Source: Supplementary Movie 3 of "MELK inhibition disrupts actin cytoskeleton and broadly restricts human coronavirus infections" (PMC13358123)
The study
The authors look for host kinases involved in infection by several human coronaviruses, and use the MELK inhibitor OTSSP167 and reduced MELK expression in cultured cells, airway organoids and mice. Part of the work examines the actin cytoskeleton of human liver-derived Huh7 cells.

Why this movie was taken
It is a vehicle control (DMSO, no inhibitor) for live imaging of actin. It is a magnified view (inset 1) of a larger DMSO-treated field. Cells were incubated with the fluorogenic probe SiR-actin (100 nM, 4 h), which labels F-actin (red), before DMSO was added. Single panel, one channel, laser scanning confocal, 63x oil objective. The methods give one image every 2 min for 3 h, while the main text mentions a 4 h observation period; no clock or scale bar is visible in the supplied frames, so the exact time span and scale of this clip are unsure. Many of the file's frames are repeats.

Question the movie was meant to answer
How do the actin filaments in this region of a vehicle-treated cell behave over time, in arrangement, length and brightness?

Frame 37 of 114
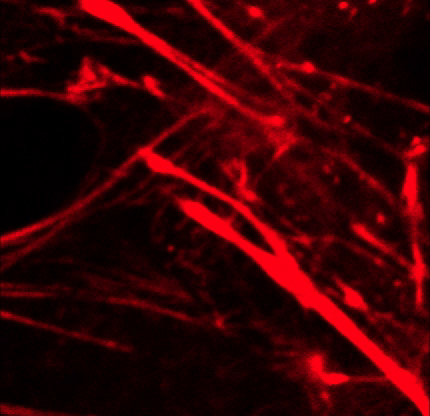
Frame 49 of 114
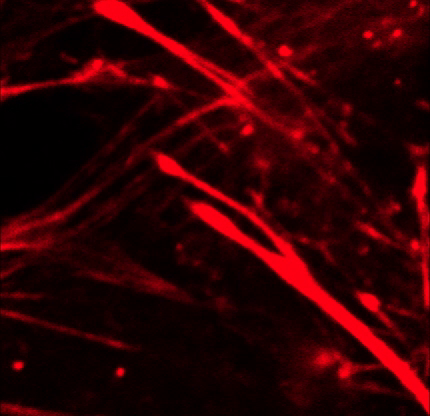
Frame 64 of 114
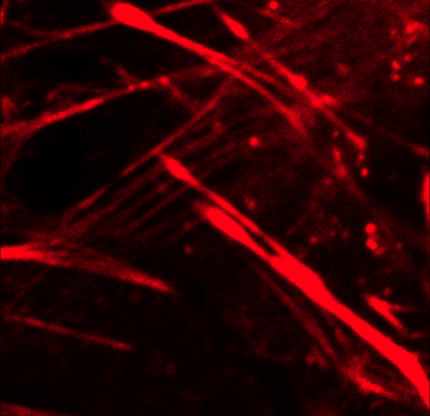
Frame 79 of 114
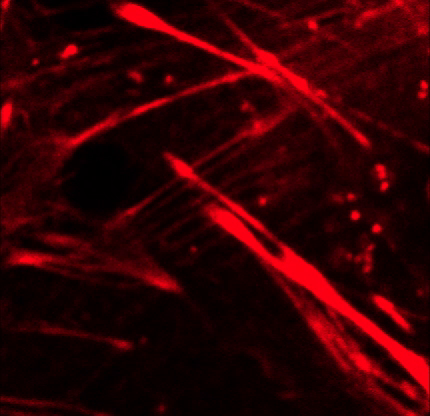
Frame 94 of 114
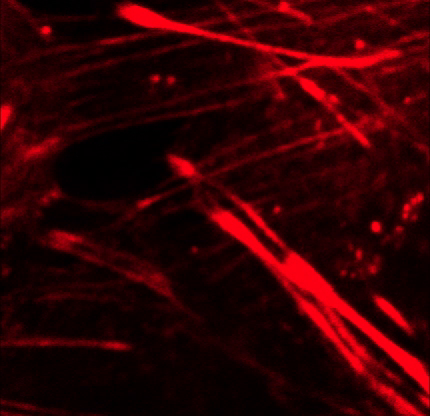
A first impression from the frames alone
A taut fibre appears to break down into a row of round actin puncta at the same place. Seen: the oblique fibre is a straight rod at 35-37, a shorter fragment at 42-54, a stub with blob-like ends at 58, two or three touching beads at 61-64, and a line of separate round puncta at 67-77. Two of these give way to a cluster of smaller, dimmer puncta between 77 and 79, and a compact body forms nearby at 105-112. A smaller example lies beside the upper arm, where a curled wisp at 37-45 is followed by round puncta at 48-54. The notes treat the puncta as vesicles or probe-laden endosomes with no stated origin. Inference: at least some may be collapsed remains of slackened stress fibres, bundled or coiled into foci, perhaps made unusually durable by the jasplakinolide-derived probe. If so, part of the local 'loss' of filaments is conversion from fibre to focus. Vesicles that happen to line up along the same track remain possible, since intermediate images are minutes apart and some are averages.

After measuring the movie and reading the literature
Bright actin dots beside a vanishing fibre
In one untreated liver cell a short piece of actin fibre vanishes where round bright dots then sit, but at least three of the six dots in the later row came from elsewhere, and whether the others are pieces of the fibre cannot be told from this movie.

The tests that would settle this, following tagged actin from fibre to dot and marking membranes, cannot be run on this movie. Signal conservation cannot be tested either, because the bright structures are clipped. What follows is therefore seen in one fibre of one cell, with two field-wide counts; the cause is untested.

The first reader saw a taut fibre shorten, bead and become a row of dots. The first part is there: a rod shortens to a fragment, has blobs, and is replaced by two round spots at the same place. The inset is a thinned version of the full-field DMSO movie, with 38 distinct images against 46. The image at 84 minutes, skipped in the inset, shows two bright spots beside a rod that is still intact; four minutes later a blob is on its end. Arrival is as good a reading as budding.

Of six spots in the row at 120 minutes, three came from outside the fibre's position. The lower pair links back to the fragment site, and one spot appears at the fragment's end and moves only 0.57 um in an hour. Those three could be remnants or docked vesicles. The row is not simply the fibre's debris, but part of it may be.

Is this a general route? Puncta occur in both independent fields, from the first image and in a cell interior nearly free of fibres. Fibres had preceded 17 of 167 new isolated puncta, 10.2%, against 11.8% at random nearby positions. The reported event is recognised by the test. Other measurements lean the other way. Twenty of 348 vanishing fragments left a punctum, against 10 of 378 time-reversed and 1.3% at shifted positions. Under OTSSP167 the figures are 4 of 174 and 2 of 158. Fibres preceded births slightly more often than they followed deaths (10.2% against 6.4%, p = 0.23), and spots in this patch increased after the fibre was lost. The excess is small, borderline and measured at one threshold, since the sensitivity run failed. Since 328 of 348 fragments left no detected dot, conversion is not the usual fate in this field.

The paper describes the loss of filaments here; its Fig. 4d pictures the dots without comment. I did not open the rendered Movie 4. Actin-rich vesicles increasing with stress-fibre loss, and bright aggregates from SiR-actin at 0.1 uM, are already published. Overlap of mobile bodies with ordinary disassembly is most likely (about 0.60); a minority of collapsed fragments remains possible (about 0.20).

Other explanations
1. Fibre collapse into foci for a minority of dots (bead A, perhaps the lower pair and the wisp): about 0.20. For: co-location, immobility of bead A, 20 of 348 vs 10 of 378. Against: spots beside the rod before it vanished; births not enriched at fibre sites, 10.2% vs 11.8%; 328 of 348 vanishing fragments left none.
2. Focus or geometry, spots being cross-sections of tilted fibres in a single optical plane: about 0.10. For: one plane, shape-changing cell. Against: spots move independently by microns.
3. Actin nodes or podosome-like foci: about 0.05. No evidence for or against in one channel.
4. Compression or repeated frames: under 0.03. Repeats are exact triplets and the objects are in the separately encoded Movie 1.
Identity question cutting across 1 and the main account: probe-induced F-actin aggregates. PMC12684325 reports these in HeLa with 0.1-10 uM SiR-actin for 6 h; here 0.1 uM for 4 h plus 3 h imaging. Untested here: no unlabelled or other-probe control.

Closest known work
Nearest opened: PMC7693753: live imaging with 100 nM SiR-actin at 2 min, trabecular meshwork cells; punctate actin-rich vesicles in untreated cells, more of them when ROCK inhibition disassembles stress fibres, read as vesicles. Same: probe, dose, interval, fibre loss with puncta. Differs: drug-induced, verapamil added, extracellular emphasis.
PMC12684325 (opened): SiR-actin at 0.1-10 uM for 6 h condensed F-actin and gave bright aggregates in HeLa; bright accumulation along stress fibres in U-2 OS. Same: probe and concentration. Differs: cell type; no single fibre followed into a spot.
Left as new: only the untested possibility that a few fragments become foci in place.
Not opened, abstract only: PMC6314544, LC3 membranes moving on actin comet tails, a known source of moving actin puncta; PMC4714978 and PMC11118565, stress-fibre maturation and repair, no fibre-to-dot conversion in the abstracts.

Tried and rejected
First detector failed on a library version, rewritten. A birth test that allowed puncta lying on fibres found them on ridges before and after (Movie 1: 38.7% at lag -1, 44.6% at lag +1, nearby ~16%; Movie 7: 60.3%, 67.1%, ~16%). This is enriched but not forward in time, and beads on fibres contaminate it, so it was replaced by isolated puncta. Signal conservation was abandoned: 2.3-5.7% of pixels are clipped and bead centres are at 255. A threshold-sensitivity run, with a display of the individual hits, returned no output, so the 20 of 348 rests on one setting and the hits were not inspected one by one. Movies 5 and 9 were only viewed. My earlier wording that most of the row drifted in is withdrawn: it is 3 of 6.

